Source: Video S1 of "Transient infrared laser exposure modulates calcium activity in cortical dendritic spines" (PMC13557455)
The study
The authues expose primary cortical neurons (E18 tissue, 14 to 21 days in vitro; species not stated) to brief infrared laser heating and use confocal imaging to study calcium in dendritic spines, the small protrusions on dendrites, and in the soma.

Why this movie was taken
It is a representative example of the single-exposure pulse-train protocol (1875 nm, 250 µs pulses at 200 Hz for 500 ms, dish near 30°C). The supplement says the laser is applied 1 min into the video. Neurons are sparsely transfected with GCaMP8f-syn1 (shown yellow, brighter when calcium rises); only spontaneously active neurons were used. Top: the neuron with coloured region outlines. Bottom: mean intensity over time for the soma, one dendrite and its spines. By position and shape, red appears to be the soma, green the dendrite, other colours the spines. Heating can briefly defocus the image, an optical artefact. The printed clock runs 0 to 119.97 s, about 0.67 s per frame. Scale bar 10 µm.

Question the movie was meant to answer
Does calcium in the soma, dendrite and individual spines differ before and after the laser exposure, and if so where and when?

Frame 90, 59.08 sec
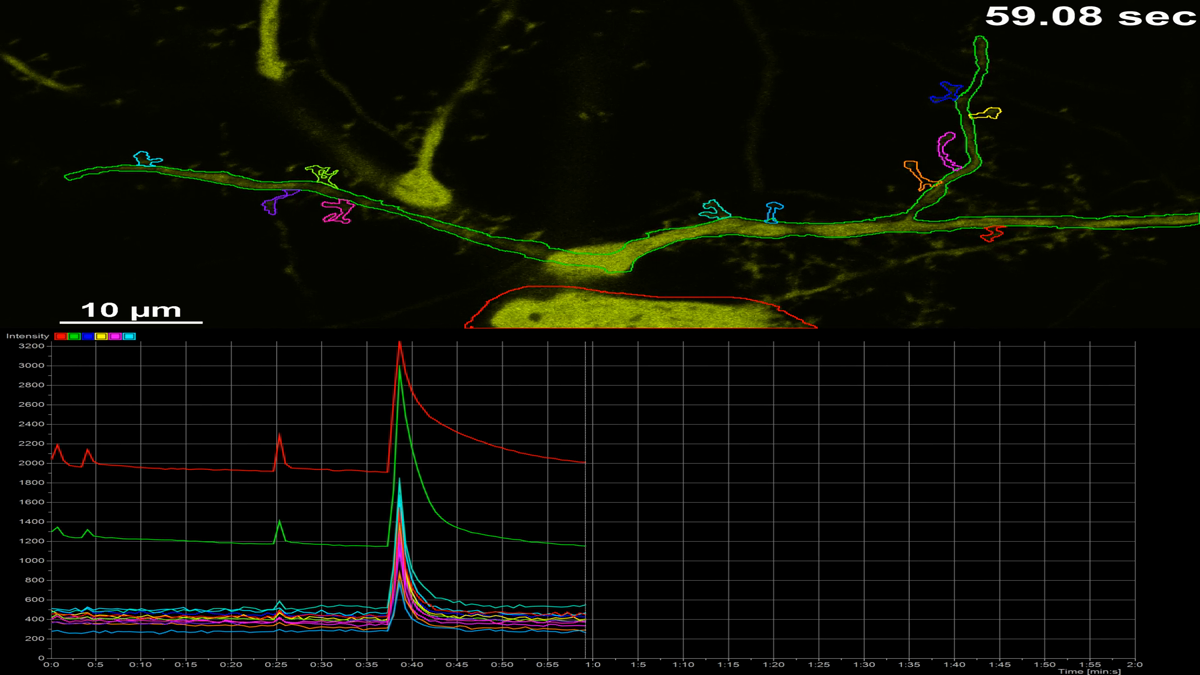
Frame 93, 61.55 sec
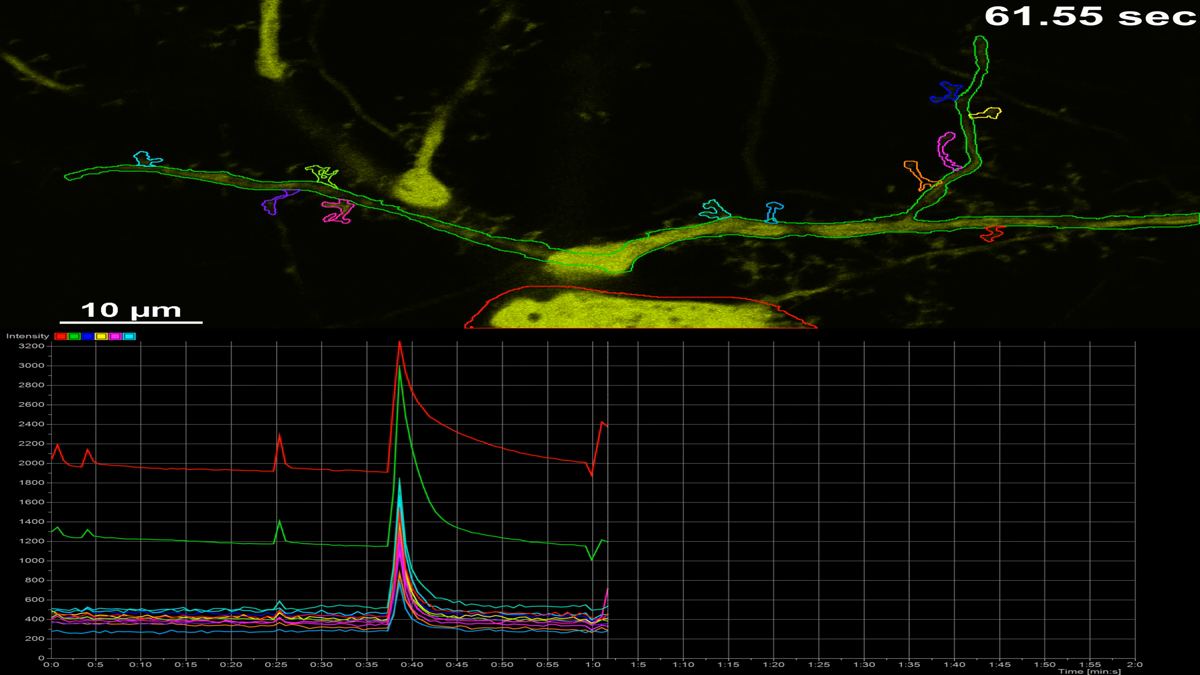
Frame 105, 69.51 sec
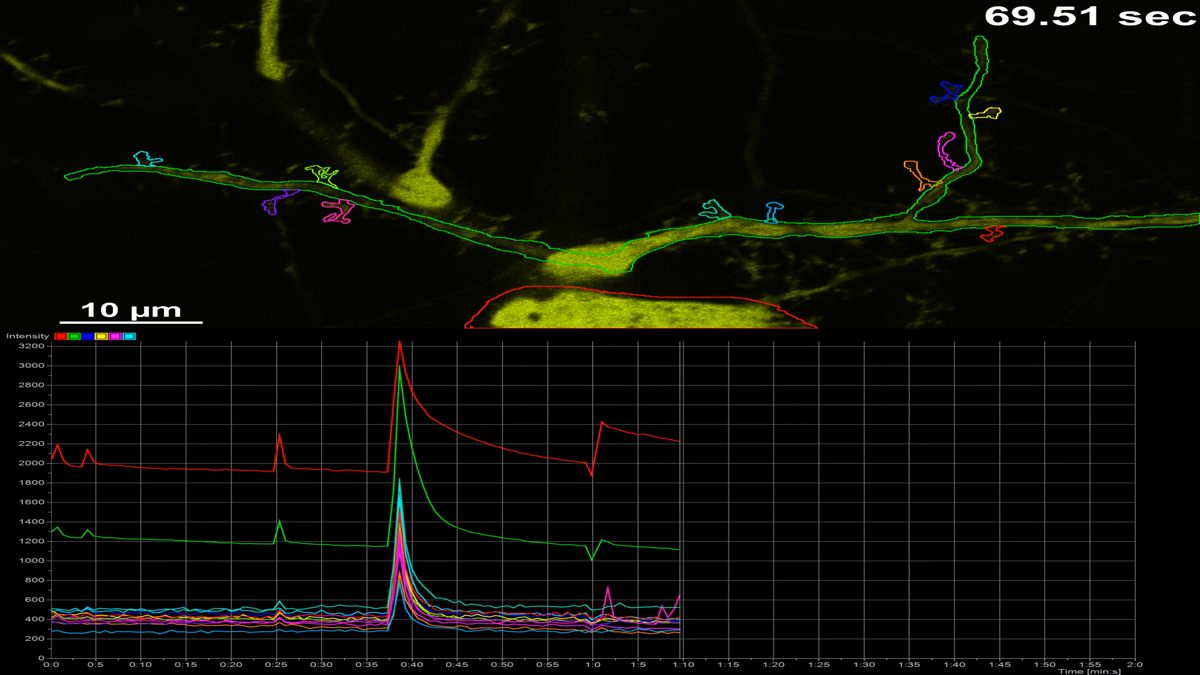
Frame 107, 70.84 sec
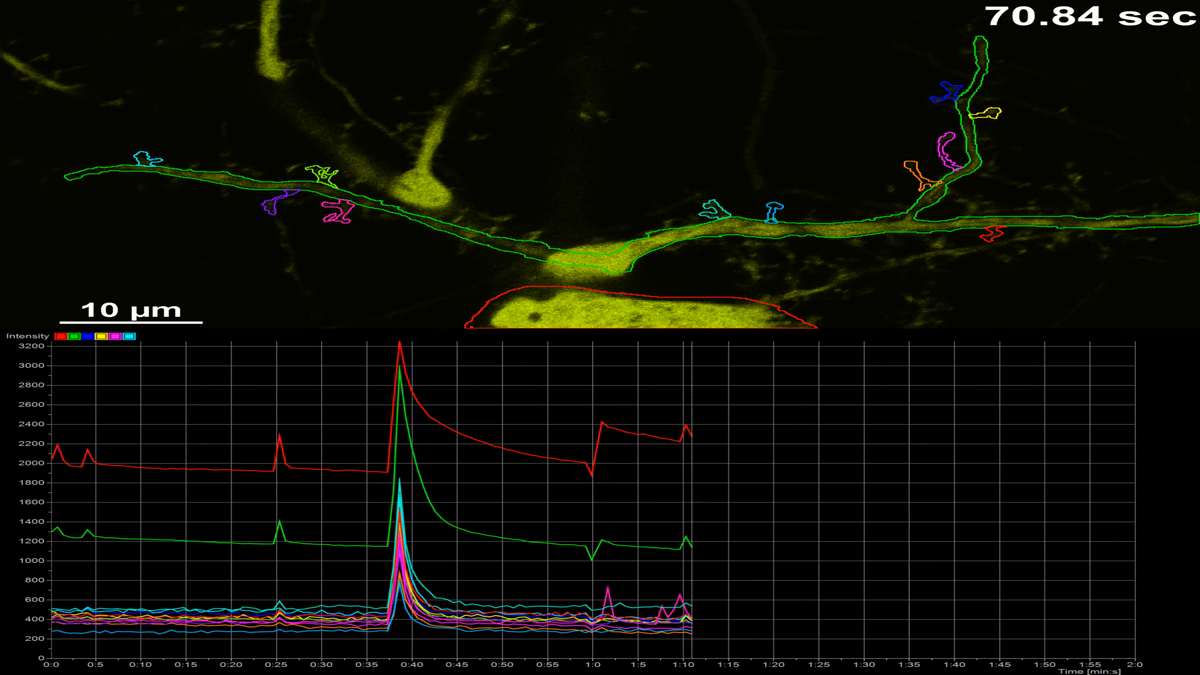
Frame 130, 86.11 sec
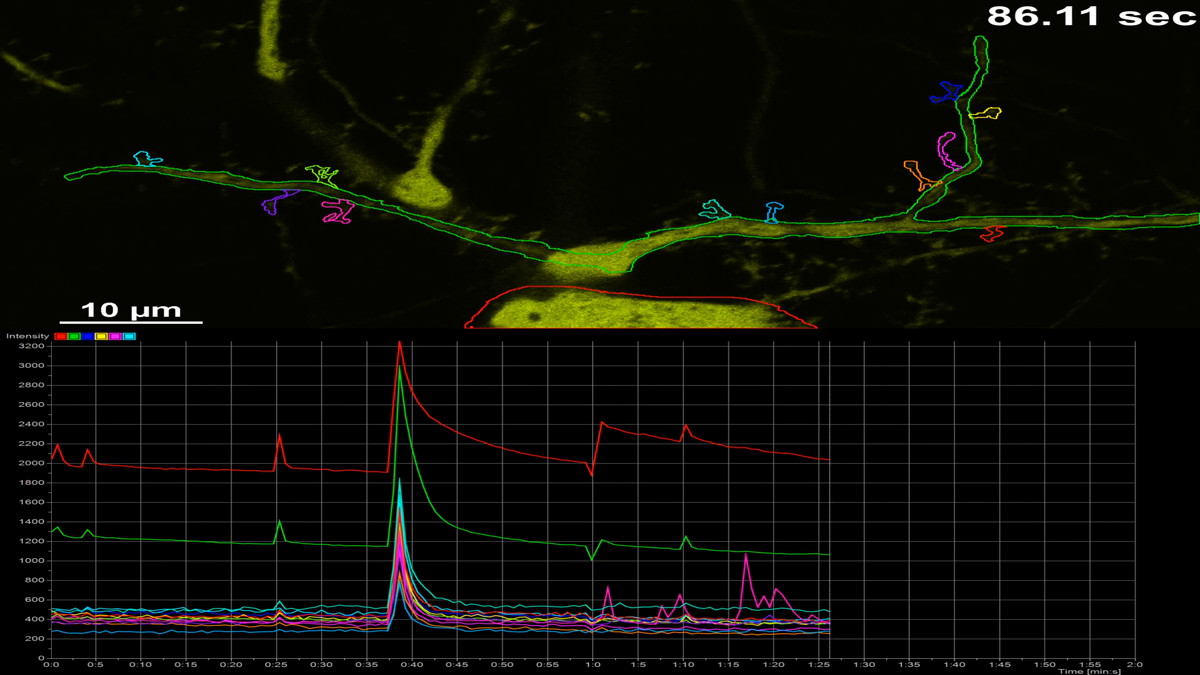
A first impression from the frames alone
A single spine turns repeatedly active within about 2 s of the laser and stays active for about 20 s. Seen: this spine shows no isolated event in the 59 s before the pulses. It then rises to about 710 (61.5 s), 520 (67.5 s), 640 (69.5 s) and 1,060 (77 s), flickers at 500-720 until about 81 s, and is silent after a small bump near 84 s. It returns near baseline between events while most other spines stay flat, which argues against displacement. Known: local NMDA receptor input raises calcium in one spine. Inference: one presynaptic partner may have been left in a transient high-release or bursting state that outlasts the heat. A chance spontaneous cluster remains possible, with one cell, no sham and a large burst 21 s earlier.

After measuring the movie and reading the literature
One spine becomes repeatedly active after laser heating
After a half-second heat pulse, one of eleven outlined dendritic spines, silent on its own beforehand, flickered with calcium for about 25 seconds, which is the effect the paper itself reports.

This is a real event in 1 of 11 outlined spines of one neuron. What could not be tested comes first: there is no sham calcium movie, no repeat on this spine and no drug block under this single-exposure protocol, so the laser as cause and the route of calcium entry are inferred.

Seen: one outlined protrusion on the left dendrite rises by 5 to 34 times the pre-laser noise at 61.6, 67.5, 69.5, 76.8, 78.8, 80.1 and 84.1 s. None of nine recovered outlines has an isolated event in the quiet windows before the laser, at three thresholds; one other spine has a single small event afterwards. The two outlines not recovered show no train in the movie's plot. From frame 102 on, neighbouring structures move by no more than half a pixel, and the soma is flat during the largest event.

Some measurements narrow the claim. The soma steps up at 60.7 and 70.2 s, so under the authors' one-second rule the first and third peaks could be spike-linked. Frame 92 is also displaced by heating. Five peaks remain independent, the first about 7 s after the laser. A small event at 104 s shows the silence afterwards is not complete.

The pattern repeats in the one other movie. After five exposures, 13 of 21 recovered spines have events outside the laser windows. In equal 18 s windows the counts are 0 of 21 before, then 7, 4 and 4 of 21.

The paper reports this as its main result and cites this movie for it: 2.1% of spines active before and 8.76% after this protocol. The supplement shows the fraction responding per neuron and the tail of very active spines. Main figure images were unavailable; only their legends were read.

The first reader's mechanism, glutamate release through NMDA receptors, is not supported. AP5 and CNQX left the response unchanged, while calcium removal, ruthenium red and 100 µM gadolinium nearly abolished it, though under repeated exposures. By contrast, ordinary spontaneous spine transients, about two per minute in unheated hippocampal cultures, are 94% removed by APV. Such spontaneous activity still leaves chance open at about 12%. Sublethal damage is not excluded either, with a modelled peak of 64°C.

What is left beyond the paper is small: one arm of the outline leads at 7 of 7 rises counted by eye, but the foot exceeds it in the largest, and two merged spines would look the same.

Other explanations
A. Was it the laser? (85% yes)
1. Chance spontaneous cluster or after-effect of the 38 s burst, about 12%. For: single-spine transients occur without heat, about 2 per minute in hippocampal culture with sodium spikes blocked; 2.1% of spines were active before the laser. Against: no isolated event in 9 outlines before the laser, including after the burst; 0 of 21 before against 13 of 21 after in Video S2.
2. Artefact (focus, drift, display) or spike-linked signals for the whole train, about 3%. For: frame 92 is displaced, and the 61.6 and 69.5 s peaks are near soma steps. Against: five peaks clear of both.

B. If the laser, by what route? (shares of the 85%; inference)
1. Calcium entry not through ionotropic glutamate receptors, as the paper proposes: about 75%. For: a check.
2. Glutamate release through NMDA receptors: about 10%. For: focal onset in one arm. Against: AP5 p = 0.995 and CNQX p = 1 against control, under repeated exposures only.
3. Sublethal membrane damage: about 15%. For: modelled peak is 64°C, near the reported 60°C damage threshold, and the authors do not exclude it. Against: spontaneous firing continued; the spine quietens and the soma still fires at 94.7 and 119.3 s.

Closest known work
PMC13557455 (source, opened): the same movie and effect, quantified in 15 neurons per protocol. Only the account of this one spine's timing and of its sub-parts is additional here.
PMC6541874 (opened at search passages): single-spine NMDA-receptor transients in unheated hippocampal cultures, about 2 per minute; same kind of isolated event, but no laser and 94% removed by APV, unlike the heat-evoked response.
PMC9371948 (opened at search passages): the same kind of transients in TTX and zero magnesium; no laser.
PMC13481085 (opened at search passages): infrared heating of cortical neurons with calcium imaging; no spine passage was returned.
PMC8415616 (abstract only): dually innervated spines; structural background for a branched outline.

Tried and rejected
Whole-image phase correlation gave zeros because the static mask dominated; replaced by local matching with a deliberate-shift control. Reading the plotted trace by colour failed. The whole-field scan of Video S2 was dominated by out-of-focus neurites; replaced by outline counts, whose first version wrongly kept the later laser windows and was redone in equal windows at three thresholds. Nine of 11 outlines were recovered in Video S1. No chance probability is given, because the events are clustered. My first report said the onset was within 1 s of the laser; that now rests on displaced or soma-linked frames and is narrowed. Searches did not return the earlier electrophysiology papers on heated synapses.

